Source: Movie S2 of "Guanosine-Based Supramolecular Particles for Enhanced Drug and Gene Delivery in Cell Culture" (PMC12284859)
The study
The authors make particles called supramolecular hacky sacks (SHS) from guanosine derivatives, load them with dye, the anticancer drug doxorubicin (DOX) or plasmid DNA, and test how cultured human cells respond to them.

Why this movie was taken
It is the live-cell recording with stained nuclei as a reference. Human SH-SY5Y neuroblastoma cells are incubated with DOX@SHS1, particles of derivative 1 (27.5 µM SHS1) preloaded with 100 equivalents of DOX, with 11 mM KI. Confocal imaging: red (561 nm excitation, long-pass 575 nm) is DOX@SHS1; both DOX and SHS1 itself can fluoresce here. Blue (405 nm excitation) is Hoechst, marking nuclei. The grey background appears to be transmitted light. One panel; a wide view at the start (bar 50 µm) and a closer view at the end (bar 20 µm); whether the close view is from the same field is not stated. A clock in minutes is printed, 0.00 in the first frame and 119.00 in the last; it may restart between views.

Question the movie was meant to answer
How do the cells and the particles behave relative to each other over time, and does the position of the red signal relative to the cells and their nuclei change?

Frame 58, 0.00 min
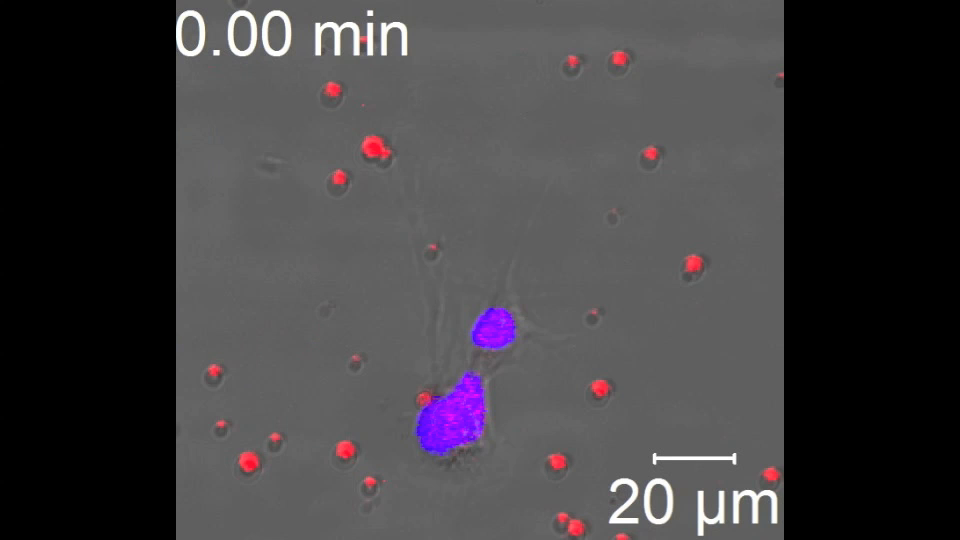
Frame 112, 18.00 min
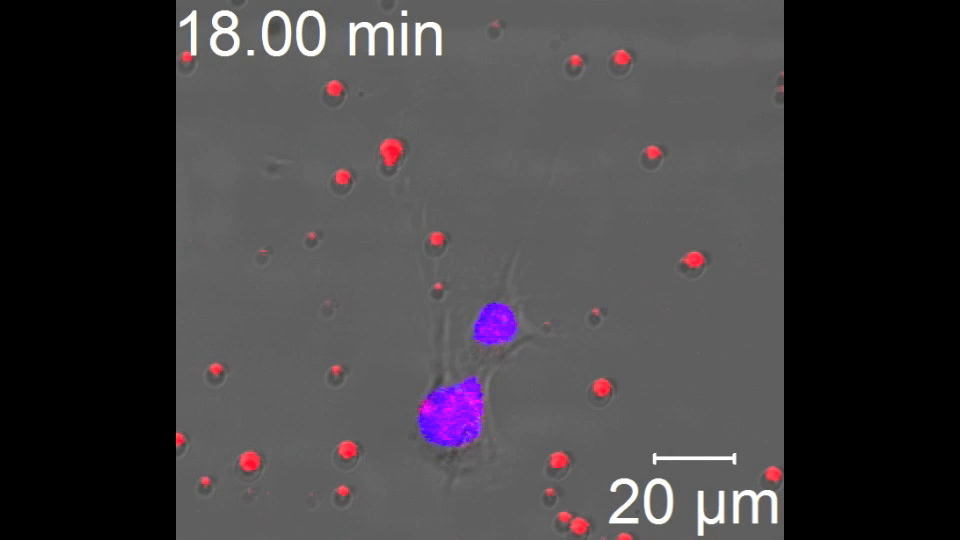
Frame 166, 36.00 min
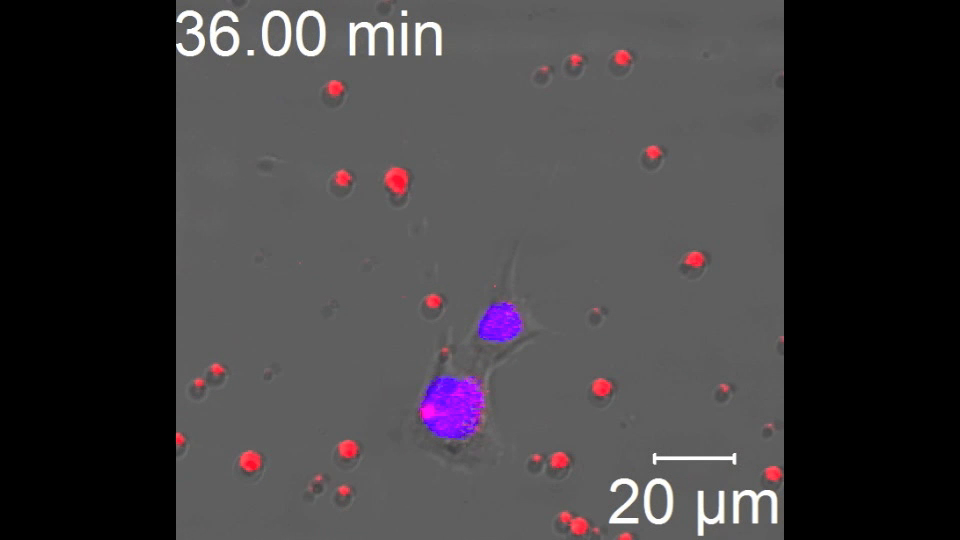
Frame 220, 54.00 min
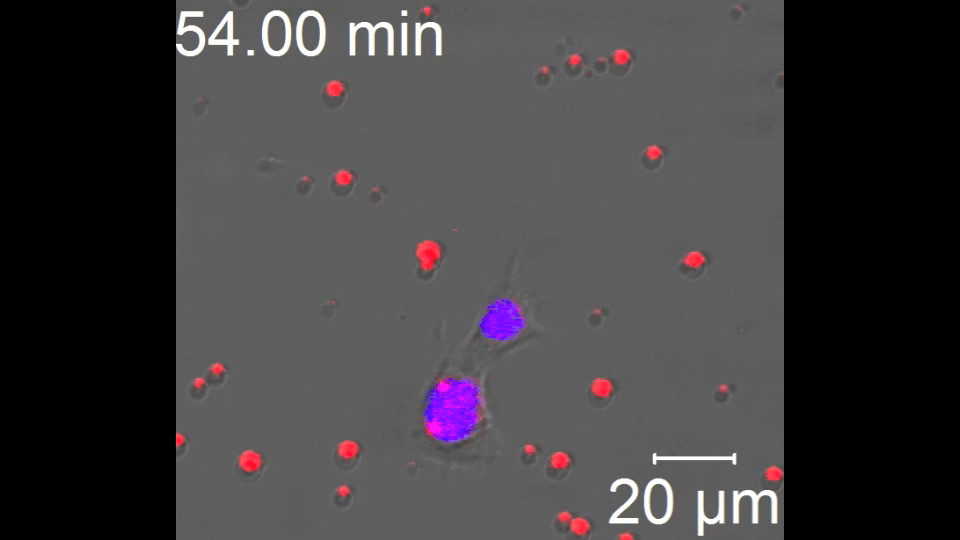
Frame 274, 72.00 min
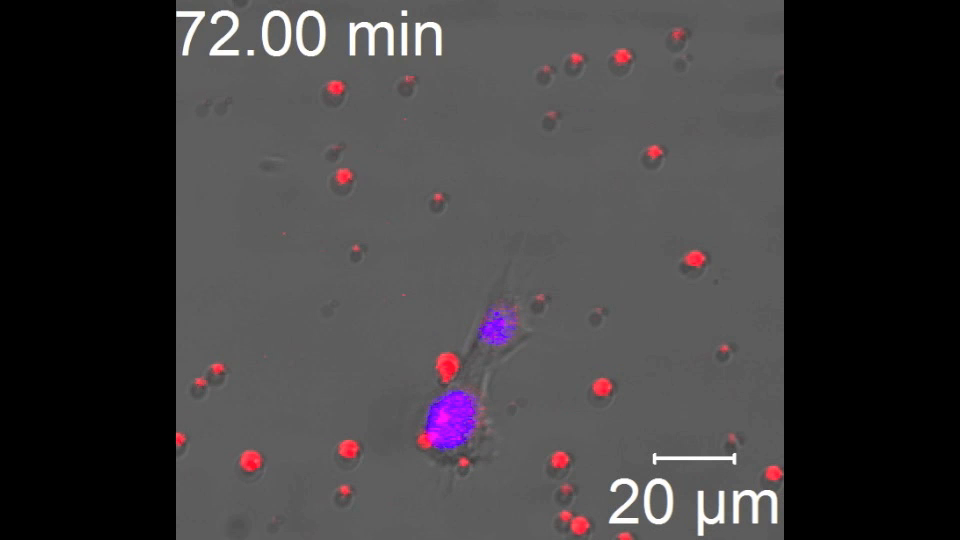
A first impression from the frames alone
Several particles ride one line with graded speeds, as if the cell pulls a stretching tether from its base. Seen: the small particle, the bead behind it and the distant cluster move toward the same cell over the same interval. The nearer ones are faster, and all speed up after about 27 min. Inference: a uniform surface conveyor would move all cargo at similar speed, whereas a gradient that falls outward and a shared onset fit an elastic process pulled from its base, perhaps with flow added. The bead string would then report strain along a single neurite-like process.

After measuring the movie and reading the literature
A cell reels in particles on a stretching arm
In the one case seen, a nerve-tumour cell drew in a long thin arm with drug particles stuck to it, and the particles spread apart on the way because the near end moved faster than the far end.

In one cell of one movie, a thin process more than 60 µm long is drawn in, and drug particles come in with it. The first reader saw graded speeds along this line and suggested an elastic tether pulled from its base. The grading and the widening gaps are real; the shared start is not, and elasticity is untested. The tests that would settle the mechanism, membrane or actin imaging and a cut between bead and cluster, cannot be run on this file.

I followed three red markers (small particle A, bead B, end cluster C) and two unlabelled swellings between B and C. Settled particles beside the line barely move. At minute 27 all five speeds fall in order outward, from 0.99 to 0.27 µm/min. All three outer gaps widen over minutes 22-44, by about 37%, 58% and 52%. Swellings of the process obey the same pattern as the particles, and the process fades from two visible edges to a line too faint to see. Retraction of one connected process with stretching is therefore the best reading.

Several results go against a simple tether. Acceleration is staggered: 1.0 µm/min is first held at minutes 28, 31, 33, 38 and 44 going outward. A bursts and stalls before that, B only settles on the line at minute 17-18, and the B-A gap first narrows from 11.8 to 8.2 µm. Time alone or position alone predicts speed poorly (held-out R2 0.37 and 0.35), but an outward wave, a uniformly stretching line and an accelerating graded flow do nearly equally well (0.86, 0.85, 0.81). Motion alone thus cannot exclude surface flow. The outermost gap keeps widening after C speeds up at minute 44, and a faint line beyond C is lost in the noise earlier, so release of an outer anchor is not supported.

The other movie opened has no comparable string of markers, and without a particle-free control the trigger is unknown.

The paper prints this sequence as Figure S19, labels the particles as internalised by endocytosis, and draws uptake through a protrusion in Figure 3; I found no measured motion or mention of stretching. Bulk neurite motion with a speed gradient is known; in the nearest study retraction is fastest at the growth-cone end and absent far from it. Viruses ride protrusions at similar speed by actin flow. What is left as new is the opposite gradient, in one process.

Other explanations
1. Uniform-speed surface conveyor: against, speeds differ nearly fourfold at one minute; time-only held-out R2 0.37. About 3%.
2. Steady conveyor, speed set only by position: for, speeds rise inward; against, held-out R2 0.35 and the swellings move too. About 4%.
3. Surface flow graded in position AND speeding up in time: held-out R2 0.81, not excluded by motion alone; only the moving swellings and the fading process argue against it, and swellings could be surface features. About 15%.
4. Stepwise loss of adhesion from the base outward, against viscous or elastic stretch: these are versions of the main reading and cannot be separated here.
5. Drift, diffusion or splice: excluded by static neighbours and ordered tracks. Under 1%.
6. What triggers retraction (response to particles as the paper proposes, DOX, light, spontaneous): untested; no particle-free movie.

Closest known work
Nearest: PMC5544698 (opened). Kymographs of docked mitochondria and phase-dense material in chick and Aplysia neurites; graded bulk motion attributed to friction with the substrate; nocodazole causes bulk retraction of the distal 75 µm. Same: whole-neurite motion with a speed gradient read from markers. Differs: there the growth-cone end is fastest and the part far from it is stationary; here the cell-body end is fastest, so gaps widen during retraction.
PMC6275320 (opened at passages): review treating axons as fluids that stretch; cites beads bound to axons moving with mitochondria and fluid-like retraction to the cell body when adhesion is disrupted. It makes the present behaviour expected.
PMC2518865 (opened): HPV-16 moves along filopodia and retraction fibres at 2.2 ± 0.8 µm/min, attributed to actin retrograde flow. Similar speed and route; different driver claimed.
PMC5299216 (abstract only): bead on lamellipodial retrograde flow.
Left as new: only the opposite sign of the gradient during retraction, in one process, with drug particles as markers.

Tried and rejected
Drift or splice: rejected. Common 27-min onset: rejected. Time-only and position-only laws: rejected as sole explanations. A specific outward wave: my first report favoured it from a check, where it was compared only with weaker rivals; on common data it is not separable from uniform stretching or accelerating graded flow, so I withdraw it. Release of an outer anchor at min 44: tested twice, not supported. The drop of D's ridge track near the cell after min 52 is unreliable and was left out of fits. A check failed on syntax and was rerun as a check.

